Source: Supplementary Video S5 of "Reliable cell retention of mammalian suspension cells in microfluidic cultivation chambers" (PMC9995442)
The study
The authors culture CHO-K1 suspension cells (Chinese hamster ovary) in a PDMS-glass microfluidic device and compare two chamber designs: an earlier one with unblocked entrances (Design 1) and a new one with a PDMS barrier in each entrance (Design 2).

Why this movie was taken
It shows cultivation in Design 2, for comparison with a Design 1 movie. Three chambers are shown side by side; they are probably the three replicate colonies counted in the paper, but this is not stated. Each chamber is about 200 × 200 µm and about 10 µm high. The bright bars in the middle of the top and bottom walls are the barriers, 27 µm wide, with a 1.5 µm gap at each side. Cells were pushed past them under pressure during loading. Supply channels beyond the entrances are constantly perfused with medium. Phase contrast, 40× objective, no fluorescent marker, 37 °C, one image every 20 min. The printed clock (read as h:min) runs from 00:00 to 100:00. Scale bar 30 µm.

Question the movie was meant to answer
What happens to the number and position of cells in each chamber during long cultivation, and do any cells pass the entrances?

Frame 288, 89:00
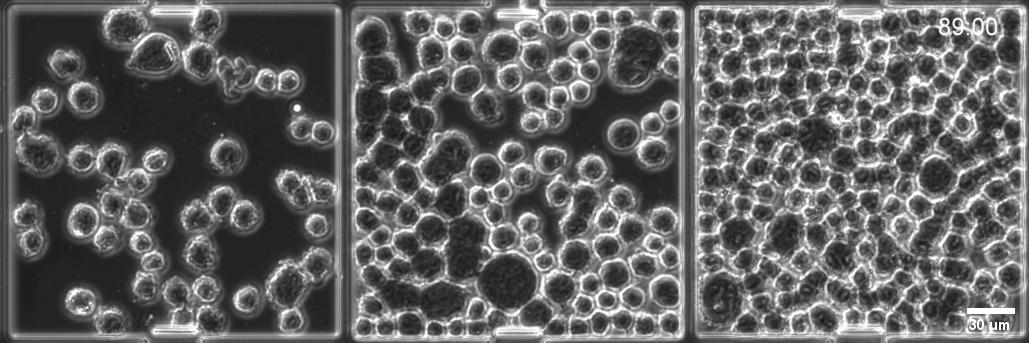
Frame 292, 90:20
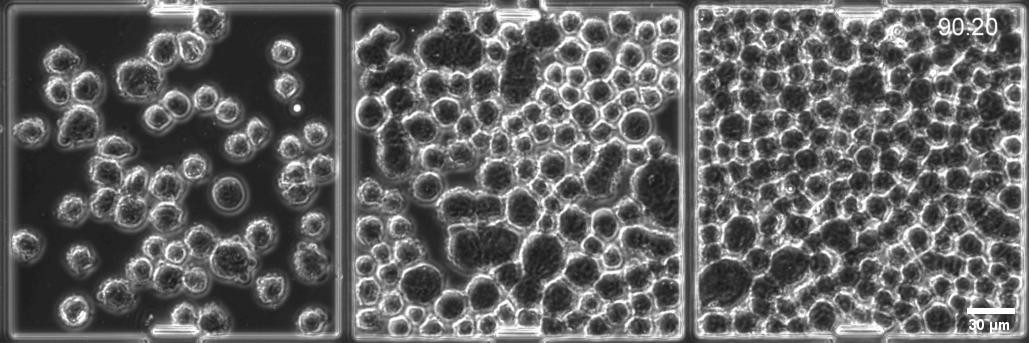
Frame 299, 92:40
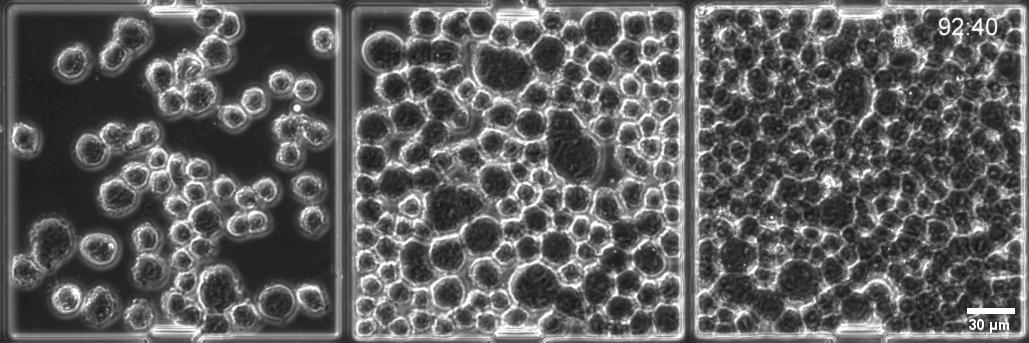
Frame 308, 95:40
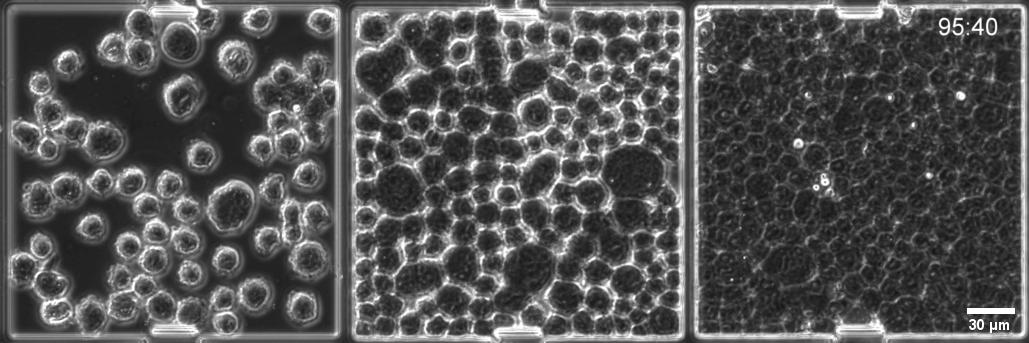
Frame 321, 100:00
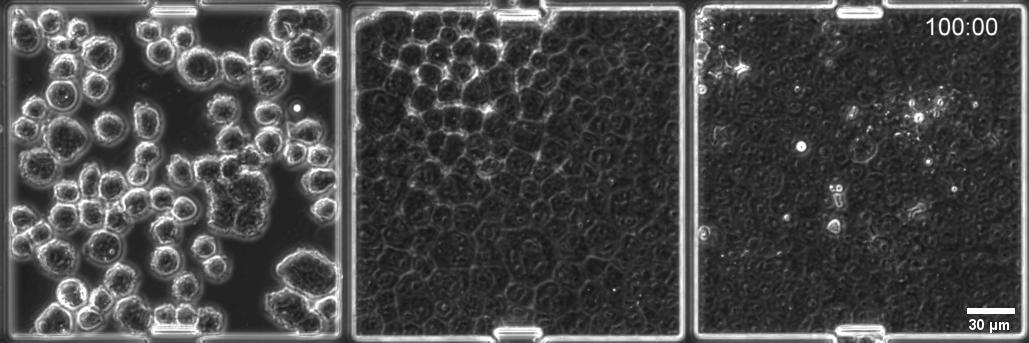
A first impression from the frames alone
Colonies may saturate by cell volume rather than cell number: contrast vanishes when cells fill the 10 µm slab. The right colony loses its bright rims from about 89:00 and is an almost contrast-free sheet by 97:00. The middle colony does the same by 100:00, although its last usable count (about 140 at 95:40) is well below the right colony's (about 200 or more at 89:00). The middle colony visibly holds many giants. A 200 × 200 × 10 µm chamber holds about 4×10^5 µm³, and a 15 µm sphere is about 1,770 µm³, so roughly 225 ordinary cells would fill it. Phase halos need medium between cells, so their loss may mark a cell volume fraction near 1. Fewer but larger cells would then reach the same endpoint. Growth beyond this point would have to build pressure, stop, or push material through the 1.5 µm gaps.

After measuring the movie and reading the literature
Cell outlines vanish as trapped colonies fill chamber
In two of three tiny chambers the bright outlines of hamster cells fade over several hours after the cells have covered the floor, most likely because they squeeze out the last liquid between them, but the movie cannot show whether total cell volume or cell number sets that moment.

Chinese hamster ovary cells trapped in a shallow square chamber divide until they run out of room. The first reader saw the right colony and then the middle one lose their bright phase-contrast rims, and proposed that cell volume, not number, sets that endpoint.

What cannot be tested comes first. Free volume needs a dye kept out of cells and true counts need a nuclear marker; neither exists here. The indirect test I could make went against the volume idea.

The fading itself is real, in two of three chambers. The right falls from mean 115 to 47 and the middle from 108 to 48, while the left brightens and the right chamber's walls sharpen, which excludes lamp and focus. Cells first cover the floor; rims are nearly gone 11.3 h later on the right and 7.7 h later in the middle. In between, bright rims shrink to pockets and then to faint polygons. No chamber with open medium fades: not the left one, nor any of three in Design 1. Squeezing out the remaining medium explains this best. Death, layering, roof lift and a rising refractive index remain possible contributors.

The claim of volume over number rests on one pair of chambers. At similar fading the middle had about 158 cells (mine 154) and the right 188 (mine 179). This favours volume, but the gap is close to counting error. Against it, area per cell before closure was equal in both (365-386 µm²). The modelled volumes predict that the middle should fill about 8.7 h after the right, after removing by hand one invalid frame from the a check fit; number predicts about 8.6 h. The observed lag was 4.4-5.0 h. Neither fits, and the model puts filling about 8-13 h too early. Late counts are extrapolations, and growth or loss after 90 h is unknown.

Does growth push material out? One granular body was seen inside the right chamber, in the top gap at frames 313-315, and beyond the barrier at 316. Profiles also appear behind the right and middle lower barriers. But entrance signals occur in the unfilled left chamber too, so pressure-driven extrusion is suggested by one followed event, not shown. Side walls move less than about 1 µm.

The source paper already says cells outgrow the space and are pushed out by others; its curves stop near the fading, without comment. The group's earlier paper reported growth until the chamber is entirely filled, and yeast work shows pressure only after filling. What is left is a modest description: rims vanish hours after coverage, which also ends image-based counting.

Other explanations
These overlap and do not sum to one. 
(1) Focus, lamp or display: about 3%; the left chamber and sharper walls speak against it. 
(2) Death or lysis as the main cause: about 10%. Against: tessellated outlines with inner rings at f310 and f321. For: bright debris gathers on the right after about 95 h. No viability stain, so not excluded. 
(3) Layering or roof lift as a contributor: about 20%; only side walls were measured. It could explain why filling took longer than the model. 
(4) Rise in cell refractive index under pressure, as in yeast: about 15% as contributor; needs quantitative phase. 
(5) Cell number sets the endpoint: about 30%. Against: 158 versus 188 cells at similar fading. For: equal area per cell and identical predicted lag. 
(6) Slower growth or loss of material from the right chamber after 90 h, making its extrapolated counts too high and shortening the lag: about 30%; not measurable because counts fail once halos go.

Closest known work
Nearest: PMC8554123 (opened by passages), same group, CHO-K1 in an 8 µm high chamber. Growth stays exponential 'until the cultivation chamber is entirely filled', with about 4.5x10^8 cells/ml at most; cell volume is taken as area x height. Same: filling, and capacity given per chamber volume. Differs: no loss of halos in the passages read, no comparison of colonies with different cell sizes. 
PMC11809470 (opened by passages): yeast in PDMS chambers build pressure only after filling the whole volume, then deform the walls, and their refractive index rises. Differs: yeast, quantitative phase. 
PMC9577106 and PMC13349192 (search abstracts only): compression and arrest or slower growth in mammalian cells. 
Left as new: only the description of halo loss some hours after 2D coverage in two CHO chambers. The volume-over-number rule is not established.

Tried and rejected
Exponential extrapolation for the right chamber as printed in a check (140 h; 87.2 h at forced rate) is wrong: it included frame 321, after halo loss. Removing that point by hand gives 82.5 h. The corresponding fit in a check (199 h) failed the same way. 
Segmentation in a check suggested larger middle cells (about 1770 versus 1500-1540 µm³), but it dropped giants and split cells on the right, so it is not used. The giant-area share in a check is noisier still because touching cells merge (middle mostly higher until about 80 h). 
Tile tracking: no clear arrest; similarity at 20 min rises somewhat but at 60 min does not. 
Wall width: no lateral bulge above about 1-2 px, about 1 µm; a weak pressure gauge. 
Entrance signal is not specific to filled chambers: right top f303-321 and middle bottom f306, f311-319 are flagged, but so are the unfilled left's top and bottom entrances at f274-301, and right top at f273-299; middle top is never flagged, and right bottom is not flagged late although a profile is visible by eye.

